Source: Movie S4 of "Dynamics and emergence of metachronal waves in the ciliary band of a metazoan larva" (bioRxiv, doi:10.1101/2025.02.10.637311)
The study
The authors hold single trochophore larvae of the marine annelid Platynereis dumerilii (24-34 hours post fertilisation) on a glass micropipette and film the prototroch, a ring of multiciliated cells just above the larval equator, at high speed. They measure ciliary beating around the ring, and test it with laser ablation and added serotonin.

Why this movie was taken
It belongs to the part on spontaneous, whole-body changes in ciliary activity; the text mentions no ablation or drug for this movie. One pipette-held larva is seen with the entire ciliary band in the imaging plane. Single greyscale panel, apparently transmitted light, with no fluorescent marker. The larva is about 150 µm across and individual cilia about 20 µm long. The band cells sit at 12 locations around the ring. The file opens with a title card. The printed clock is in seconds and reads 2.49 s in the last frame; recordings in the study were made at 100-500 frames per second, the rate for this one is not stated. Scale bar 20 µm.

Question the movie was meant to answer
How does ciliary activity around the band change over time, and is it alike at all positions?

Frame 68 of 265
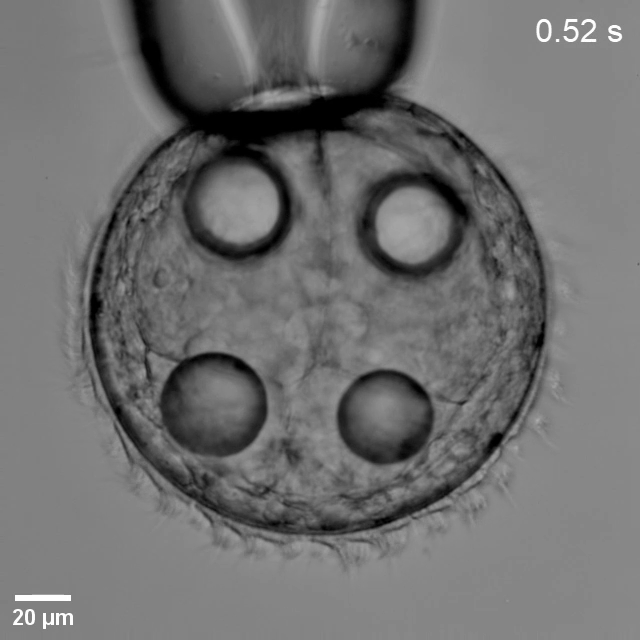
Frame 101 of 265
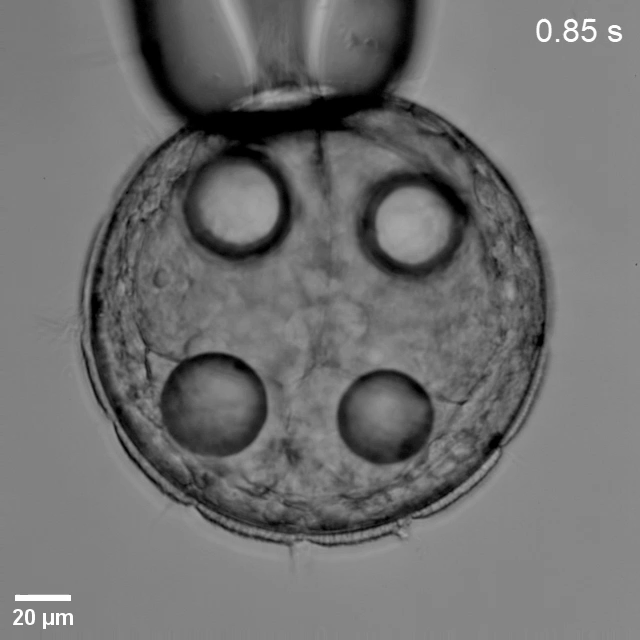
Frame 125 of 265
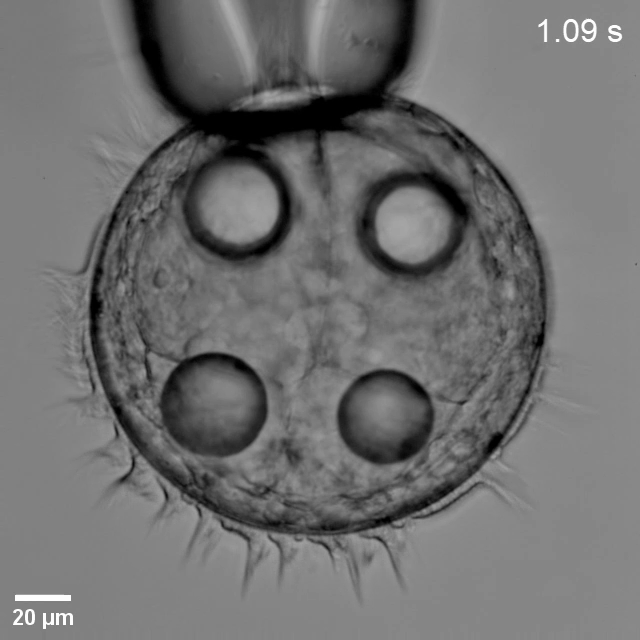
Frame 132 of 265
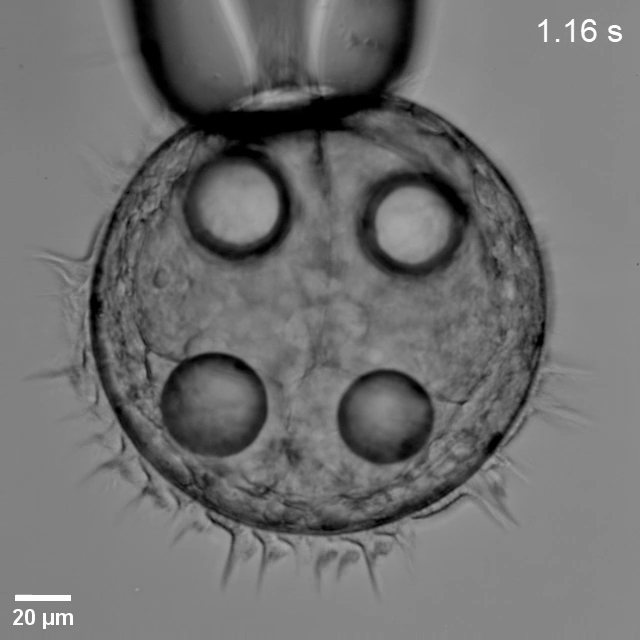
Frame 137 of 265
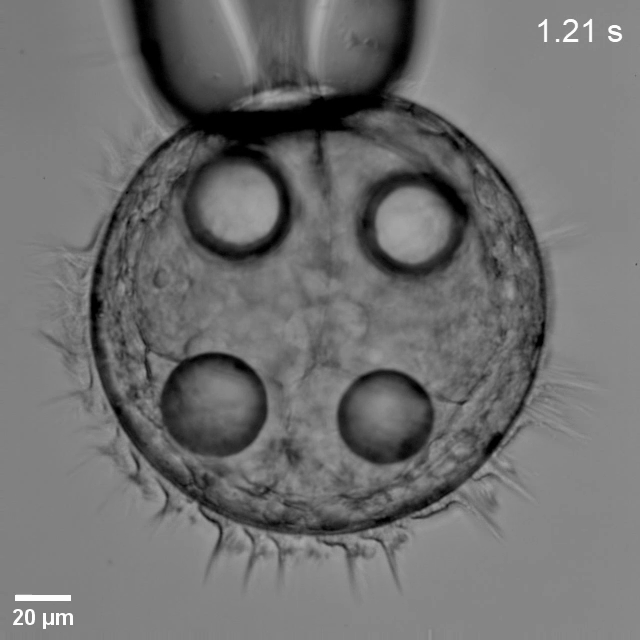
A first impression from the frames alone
The cells stop together but restart individually. Seen: travelling tufts stall within about 0.02 s (two frames at 0.01 s per frame) in nearly all cells that can be followed, and the ring is a closed rim by about 0.63 s. Reopening is spread from about 0.74 s (first stirring) to about 1.5 s (last cells). The stop is therefore far tighter than the restart. Inference: stopping follows a fast shared command, while restarting is set by each cell, for example by its own calcium clearance or recovery threshold. Earlier work on this larva links cholinergic ciliomotor input and rising calcium to closure, but neither is visible here.

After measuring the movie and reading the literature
Larval cilia stop together and restart piecemeal
In one filmed event in one worm larva, all 11 visible sections of the belt of beating cilia stop within about three hundredths of a second but restart over more than half a second, which the authors themselves already report.

The larva swims with a belt of multiciliated cells and now and then folds all its cilia flat. The first reader claimed that the belt stops as one and restarts cell by cell. This movie holds one such closure in one larva, and neither calcium nor nerve activity can be seen in it, so cause cannot be tested here.

The observation stands. In 11 of 11 visible segments activity halves within a range of 27 ms, SD 9 ms. In the 9 segments where tufts can be followed, they brake within about two frames, and then the cilia fold. Artificial one-frame shifts are recovered in all 11, so the stop scatter is at the limit of 10 ms sampling. Restart at the same level runs from 0.91 to 1.48 s, SD 0.20 s. The restart spread is 9 to 39 times the stop spread in 15 of 15 measurement settings, and still 6 to 25 times without the three faintest segments.

The interpretation is partly supported. A shared stop command is well founded on earlier work, in which one cholinergic neuron contacts every prototroch cell and arrests go with rising calcium. Restart set by each cell is plausible but incomplete. Within a cell, restart is usually a sweep rather than a moment: it runs downstream in 8 of 11 segments but not in 3. Neighbouring segments restart at similar times (p 0.0002). In the long arrests of Fig. 5B, brief twitches seem to line up in time at several cell boundaries, which suggests some partial restarts are shared (by eye).

I also looked for a ring-wide order of restart. With all 11 segments it is significant in every setting. It falls below p 0.05 in only 3 of 15 settings once three faint segments are dropped, and the whole-ring example in Fig. 5D, read by eye, gives p 0.14 in 10 cells. I do not claim it.

The source paper already says that all cilia stop almost simultaneously, consistent with neuronal signalling, and resume at slightly different times, variably from cell to cell. Fig. 5 plots the edges, and restart slopes are measured in five larvae. The movie's own legend says the same. What remains is a per-segment comparison for one closure, which adds numbers but no new biology. No other supplied movie has a spontaneous closure: 0 of 3.

Verdict: observation confirmed, already in the source paper, mechanism untested here.

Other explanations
1. Independent restart clock in each cell (first reader). For: breaks at cell boundaries, residual SD 0.09 s after the cosine fit, no significant ring order in Fig. 5D. Against: neighbour likeness, shared twitches in Fig. 5B. 0.55 as the main factor.

2. Graded release around the ring. For: cosine p 0.0035 or less in 15 of 15 settings with 11 segments. Against: p below 0.05 in only 3 of 15 without the three faint segments; eye-read upstream onsets of Fig. 5D (n=10 cells, SD 0.075 s, range 0.21 s) give R2 0.44, p 0.14. 0.3.

3. Focus or tilt exaggerating lateness at upper right. For: the order weakens when those 3 segments go. Against: they are scaled to their own baseline, their stop is scored on time (0.492-0.498 s), contrast correlates weakly (r -0.28). It cannot explain the main result, since the ratio is still 6-25 without them. As cause of the gradient about 0.2.

4. Pipette. Segment 208 beside it restarts early (0.93 s) and segment 290 on the other side last (1.48 s), so no single effect. About 0.07.

5. Mechanical spread between cells. Fronts break at boundaries; the paper finds waves do not cross about 4 um gaps. About 0.05.

6. Stop synchrony produced by slow sampling. Ruled out above about 0.02 s by the shift test; order finer than 10 ms is untested.

7. Threshold bias: restart amplitude grows slowly while stop is abrupt. It alters the ratio (9 to 39) but not its direction, 15 of 15 settings.

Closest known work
10.1101/2025.02.10.637311 (source; opened, text, Methods and Fig. 5): same finding, same movie, same neural and calcium explanation. Left over here: the per-segment numbers for one closure, and a weak ring-order lead.

PMC5531833 (Veraszto 2017; opened, passages): nearest other paper. Arrests synchronous across ciliary bands and driven by cholinergic neurons; cilia arrested while calcium rises, beating as it falls; paratroch restarts 19 +/- 3 ms after prototroch at 3 days. Same stop command; differs in age, and compares bands rather than cells round one band.

PMC7017327 (review) and PMC5498132 (commentary): search abstracts only, not opened; same circuit.

Searches 7, 8, 21, 26 and 27 showed no paper on restart order around a prototroch.

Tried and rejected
Order in stop times: cosine R2 0.46, p 0.08, amplitude 8 ms, below one frame; not claimed. Stop-restart correlation -0.45 to -0.52, n=11, stop differences at frame limit; not claimed. Ring-order gradient as a finding: downgraded after the drop-three test and the Fig. 5D reading. 'Restart usually begins upstream' narrowed to 8 of 11. 'Restart front equals wave speed' narrowed to 4 selected segments. The single '22 times' replaced by 9-39 over 15 settings. Closures in S1-S3 as replicates: none spontaneous. Fig. 5D values were read by eye from the picture, not digitised.

